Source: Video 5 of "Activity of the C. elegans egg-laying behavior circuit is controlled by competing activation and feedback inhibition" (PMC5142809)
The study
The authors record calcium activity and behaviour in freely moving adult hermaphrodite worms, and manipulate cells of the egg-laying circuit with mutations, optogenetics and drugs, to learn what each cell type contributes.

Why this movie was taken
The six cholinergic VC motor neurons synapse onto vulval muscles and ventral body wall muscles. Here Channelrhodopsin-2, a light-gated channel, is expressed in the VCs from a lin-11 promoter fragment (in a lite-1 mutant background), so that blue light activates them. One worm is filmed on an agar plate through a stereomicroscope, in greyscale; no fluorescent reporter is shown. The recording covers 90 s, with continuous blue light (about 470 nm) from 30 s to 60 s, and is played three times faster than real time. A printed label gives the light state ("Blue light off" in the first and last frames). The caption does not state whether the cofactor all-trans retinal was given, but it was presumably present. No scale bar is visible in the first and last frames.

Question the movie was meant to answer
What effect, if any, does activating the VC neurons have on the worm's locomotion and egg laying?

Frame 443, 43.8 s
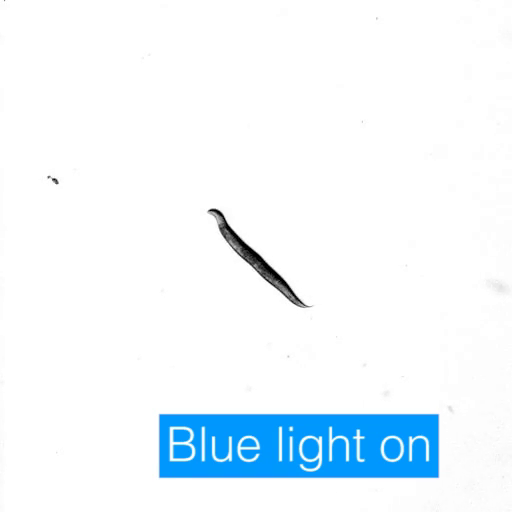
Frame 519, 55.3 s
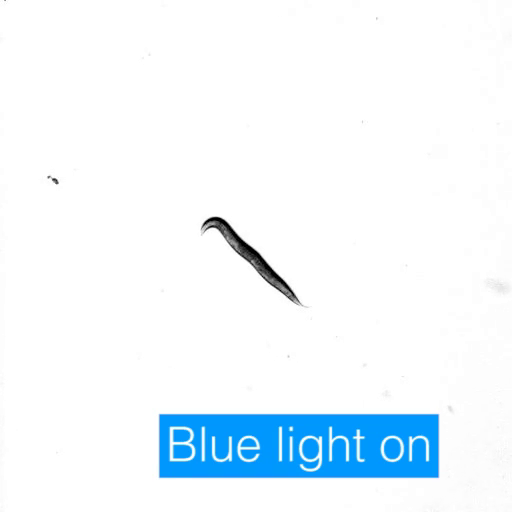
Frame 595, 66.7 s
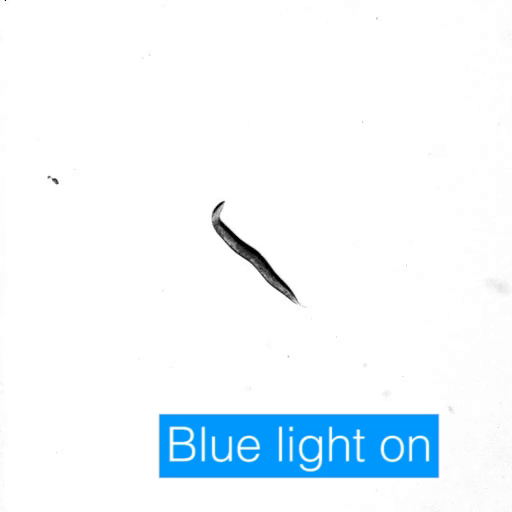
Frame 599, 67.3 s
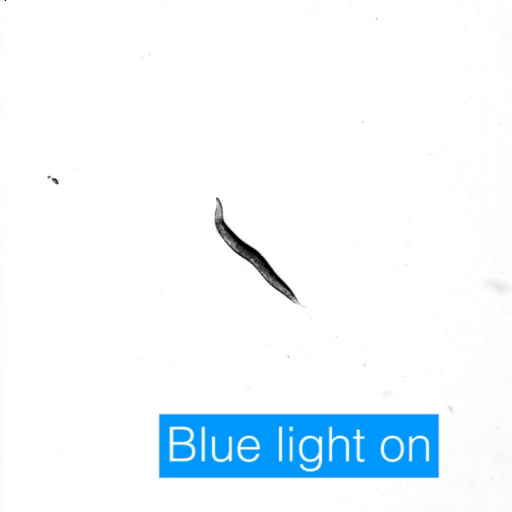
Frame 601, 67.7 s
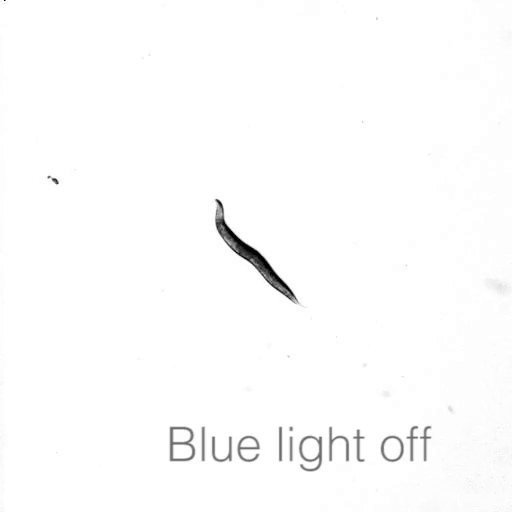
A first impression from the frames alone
The arrest has a sharp front edge: the head hinges in front of a straight, immobile trunk. Frames: at about 38-44 s and again near 67 s the head bends strongly while the trunk immediately behind stays almost straight, so the bend looks like a kink at the neck, not a smooth gradient. Established knowledge: head muscles are innervated by nerve-ring motor neurons, neck muscles by both nerve ring and ventral cord, and body muscles by the cord. Inference: the edge may mark where cord-driven muscle begins, which would place the block in the ventral cord or its muscles instead of in head rhythm circuits. VC processes lie mainly around the midbody, so a block reaching the neck suggests spread through other cells or expression outside the VCs.

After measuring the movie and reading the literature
Light-stiffened worm still bends its head
In the one worm filmed, switching on the VC nerve cells made the trunk short and straight while roughly the front sixth could still bend, though slowly and not with the sharp neck hinge that the still frames suggest.

What cannot be tested comes first. The movie has one worm, no calcium signal, no visible muscle rows and no local illumination, so the proposed cause, an edge where cord-driven muscle begins, is untested.

What is seen is a strong contrast between front and trunk. The middle half of the body is straight in 98 of 98 measured frames during the arrest, 0 of 74 before light and 0 of 65 after frame 620. In frames 405-451 the head turns through 113 degrees and the trunk through 3. In 4 of 4 head-bend episodes curvature falls to half at 0.165-0.175 body lengths, close behind the border between pale pharynx region and dark gut.

The 'hinge' does not hold at the times given. The two episodes there fade over 0.23 and 0.34 body lengths; the sharp ones, 0.07, are the two bends to the other side. Even those resemble the flanks of normal crawling bends, 0.08-0.13. The change from pale to dark helps to create the look of a kink, and it is also visible in normal crawling. The quoted times are about 1.5-fold too long (inference).

Two further results narrow the claim. A bend already in the trunk at light onset moves out to the tail by about frame 429, so the trunk is not frozen at first. And the head is affected: 13 changes of direction in 74 pre-light frames but 1 in 66 at 453-583. Head circuits cannot be called spared.

Trunk muscle contraction remains the best account. The body is 10-11% shorter by frames 317-345, the HSN movie shows no shortening at onset, and nor do the paper's worms without retinal. Some measurements fit poorly: outline area drops 13-14%, width does not grow, and the head region also measures shorter; loss of pale tips from the mask may contribute. An innervation edge and a purely mechanical edge, a stiff trunk meeting a thin head, cannot be told apart.

The argument for spread beyond the VCs is weak as stated, because the paper describes distributed VC1-3 and VC6 synapses on ventral body wall muscle. A straight trunk from ventral motor neurons is a better hint, but only that.

The paper already reports the shortening, the arrest and the mobile head and tail, marks them in Figure 3D and explains them by VC innervation. Fouad et al. is the nearest other work. What is left is a boundary position and a slowed head in one worm: low interest.

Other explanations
(a) Mechanical edge: a stiff trunk meets a thinner, softer head, so the bend ends there whatever the innervation. For: the edge is close to the pharynx/gut border and width rises smoothly from about 7 px at 0.06 BL to 12 px at 0.17-0.20. Against: bends pass freely there before and after light (SD ratio 0.83 and 1.10), which shows only that the stiffness is light-induced. Not separable here. 0.35.
(b) Neural decoupling without contraction. For: head sign changes become rare, and Fouad et al. saw slow heads after decoupling. Against: prompt shortening and no independent tail rhythm. 0.1 alone.
(c) ChR2 outside the VCs or recruitment of other motor neurons. For: straight and not ventrally coiled trunk. Against: the paper calls expression VC-specific; no expression image in the figures I viewed. About 0.3, compatible with the main explanation.
(d) Response to light or handling. Against: lite-1 strain, no-retinal control, HSN movie. 0.02.
(e) Artefact. The straight trunk is not one (98 of 98 against 0 of 139). The hinge look partly is, from optical contrast: 0.5 for that part. Shortening appears at thresholds 190-235 but its exact size is uncertain.

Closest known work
Nearest: PMC5142809 (source, passages opened): same worm, same mobile head and contracted trunk, same kind of explanation. Left as new: a boundary position in one worm and the head slowing.
PMC5780042 (Fouad 2018, passages opened): inhibiting neck muscle stops head waves at the neck; strong decoupling slows the head. Differs: inhibition and not VC excitation, and the tail keeps a rhythm.
PMC6173582 (Tolstenkov 2018, passages opened): depolarising AS or all cholinergic cord neurons shortens the body; AS worms still propagate waves, and all-cholinergic activation gives contraction and coiling.
PMC10081309 (passages opened): no VC optogenetic result in the passages returned.
PMC5780044 and PMC4731793: openings seen in search only, not opened.

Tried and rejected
Literal hinge: rejected at the cited times, where 0 of 2 episodes is sharp, and not exceptional elsewhere, where 2 of 2 are at the resolution limit. Trunk immobile throughout: rejected. Head rhythm spared: rejected. Same edge with HSN activation: absent. Looked for the vulva to assign dorsal and ventral: averaged straightened images show a slight dent and bulge near 0.5 BL during light, but I could not identify the vulva, so sides stay unassigned. A check returned nothing and a check segmented the blue label; a check replaced them. My first report gave about 9% shortening at 317-333; the corrected value is 10-11%. Searches for a later VC optogenetic study with a curvature map found none, which does not prove absence.

